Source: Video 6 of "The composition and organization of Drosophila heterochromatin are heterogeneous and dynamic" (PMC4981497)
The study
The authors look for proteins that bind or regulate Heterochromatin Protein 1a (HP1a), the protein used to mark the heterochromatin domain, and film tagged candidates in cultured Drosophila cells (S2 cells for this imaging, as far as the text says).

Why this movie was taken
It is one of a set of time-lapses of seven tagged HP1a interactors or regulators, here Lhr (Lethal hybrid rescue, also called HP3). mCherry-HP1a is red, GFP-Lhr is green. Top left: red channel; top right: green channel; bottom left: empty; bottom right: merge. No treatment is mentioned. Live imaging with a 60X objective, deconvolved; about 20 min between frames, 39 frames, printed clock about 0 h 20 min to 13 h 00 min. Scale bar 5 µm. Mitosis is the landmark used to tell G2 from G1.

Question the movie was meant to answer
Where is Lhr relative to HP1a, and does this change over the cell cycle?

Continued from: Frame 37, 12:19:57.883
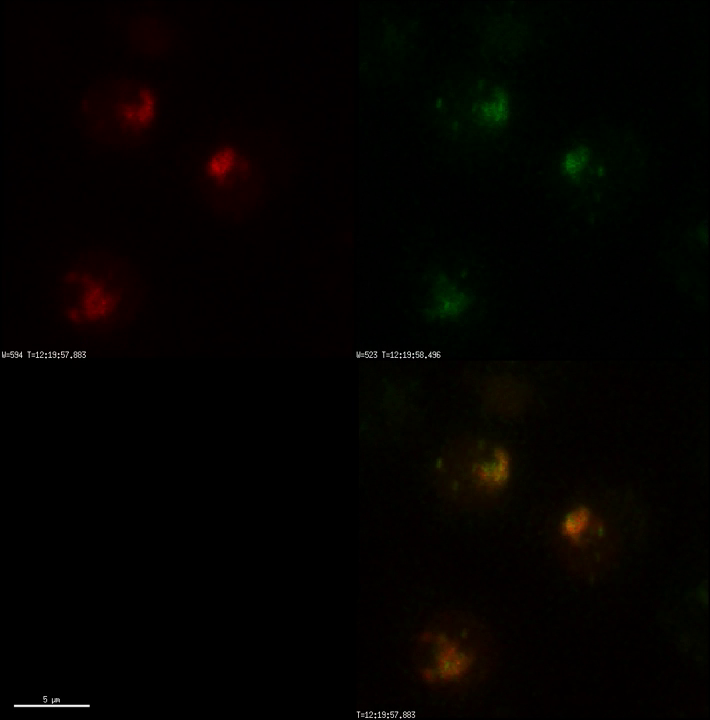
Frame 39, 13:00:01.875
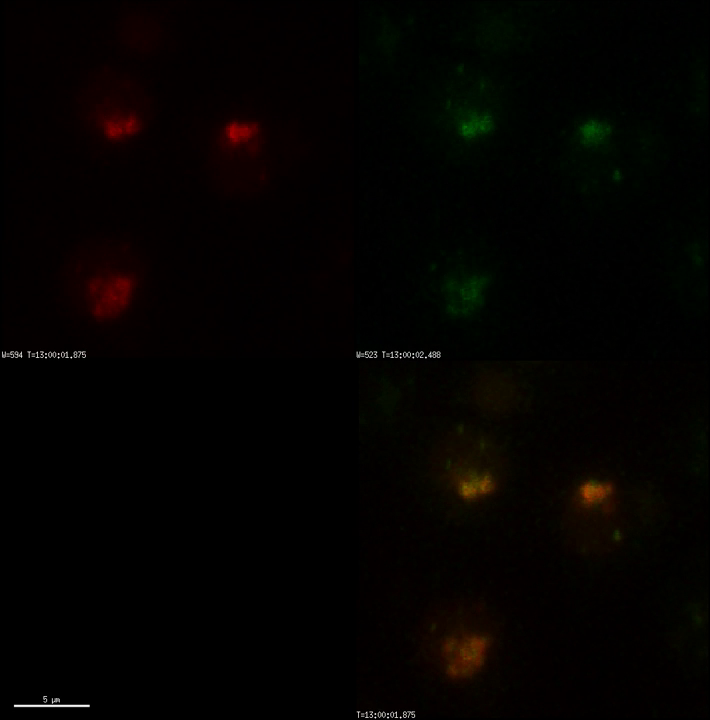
Both daughters are still in interphase at the end, turning their nuclei with Lhr bound at the same two kinds of site. The upper daughter's HP1a cap moves about a quarter turn by 12:40, then slows, while its Lhr puncta move the same way and stay across from it. The lower daughter's cap turns less. Its punctum, again on faint HP1a, now lies about 3 µm away across the nucleus, so tilt probably explains its earlier closeness to the cap.

The neighbour's two-armed domain becomes a bar by 12:40 and a compact mass by 13:00, so any loosening was temporary. Lhr now occupies most of this mass, which weakens the case for Lhr-poor arms.

Overall, Lhr overlaps HP1a before division, disperses in mitosis, and is back on the HP1a masses by 6:20, with at most a weak beginning at 6:00. After that both daughters' caps gain Lhr relative to HP1a: the upper from about 0.40 at 7:20 to 0.65 by 10:20, staying near there, and the lower from 0.35 to about 0.5 before easing to 0.4-0.5. So Lhr occupancy is not fixed by HP1a amount and differs even between sisters. The outlying puncta make the same point. Seven hours after division, S-phase entry remains undetermined.

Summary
HP1a binds H3K9-methylated repeats and recruits partners, Lhr among them in other work. From 0:20 to 4:40 one nucleus, in G2 at least near the end, keeps several HP1a domains that shift and deform as it turns. Lhr is patchy within them, weaker in one compact domain, and concentrated in sharp outlying puncta, some on faint HP1a foci. By 5:20 the domains have drawn into one mass at the side of the nucleus, with Lhr even across it. By 5:40 the cell is in mitosis and both proteins disperse, probably because H3S10 phosphorylation ejects HP1a. At 6:00 HP1a is back on two separating masses while Lhr is mostly a haze, at most weakly enriched there; by 6:20 Lhr is concentrated on both. Each daughter then holds one main HP1a cap at the nuclear edge, filled by Lhr. At 6:40 and 7:00 a few Lhr puncta lie outside the upper daughter's nucleus; from 7:20 they are nuclear, mostly across from the cap. Cap and puncta generally turn together to 13:00, so the chromatin sites probably persist while the nuclei rotate. No second division occurs in the daughters, and S-phase entry is undetermined.

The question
Partly answered. Lhr lies within the HP1a domain and also at small HP1a-poor sites, both before (0:20, 4:40) and after mitosis (11:20, 13:00). It leaves with HP1a at 5:40 and is largely back by 6:20. Its distribution changes: through most of G2 it is uneven, with about half as much Lhr per HP1a in one domain, and it evens out by 5:20, before division. After division it fills the cap and Lhr per HP1a climbs, from about 0.40 at 7:20 to 0.65 by 10:20 in the upper daughter and from 0.35 to about 0.5 in the lower, while the puncta look fainter. That suggests broader coverage after mitosis, but clustering of domains, focus, bleaching and channel leak could contribute. Only one division was followed and frames are 20 minutes apart. Only late G2 and early G1 are securely placed: in a companion film PCNA foci appear within two hours of division, so the later hours here may include S phase.

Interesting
1. Lhr puncta are bright where HP1a is faint, and usually lie opposite the cap (7:40, 11:20, 13:00). They may be telomeres in a Rabl arrangement. The Lhr enrichment is clear, but the identity is uncertain, because in cultured SL2 cells its partner HMR mostly forms foci near centromeres (PMC8412352). Label HOAP, CID and telomeric repeats, and test whether the puncta survive Hmr or HP1a depletion.

2. Lhr returns more slowly than HP1a: at 6:00 it has about half the Lhr per HP1a seen at 6:20, and both daughters keep gaining it for hours. Lhr may need more HP1a, Hmr, import or new synthesis. Confidence is low for the lag (one division, one frame, weak signal) and moderate for the later gain. Film many divisions every 30 seconds with the fluorophores swapped, with and without Hmr. This would also show whether the puncta outside the nucleus at 6:40 are real precursors.

3. Cap and puncta turn together, and the neighbour turns differently (10:20, 12:00). Cells probably rotate their own nuclei, perhaps through microtubule motors pulling on the envelope. Confidence is fairly high for rotation and low for the motor. Label lamin and a cytoplasmic landmark in 3D, then depolymerise microtubules or deplete dynein or LINC proteins.

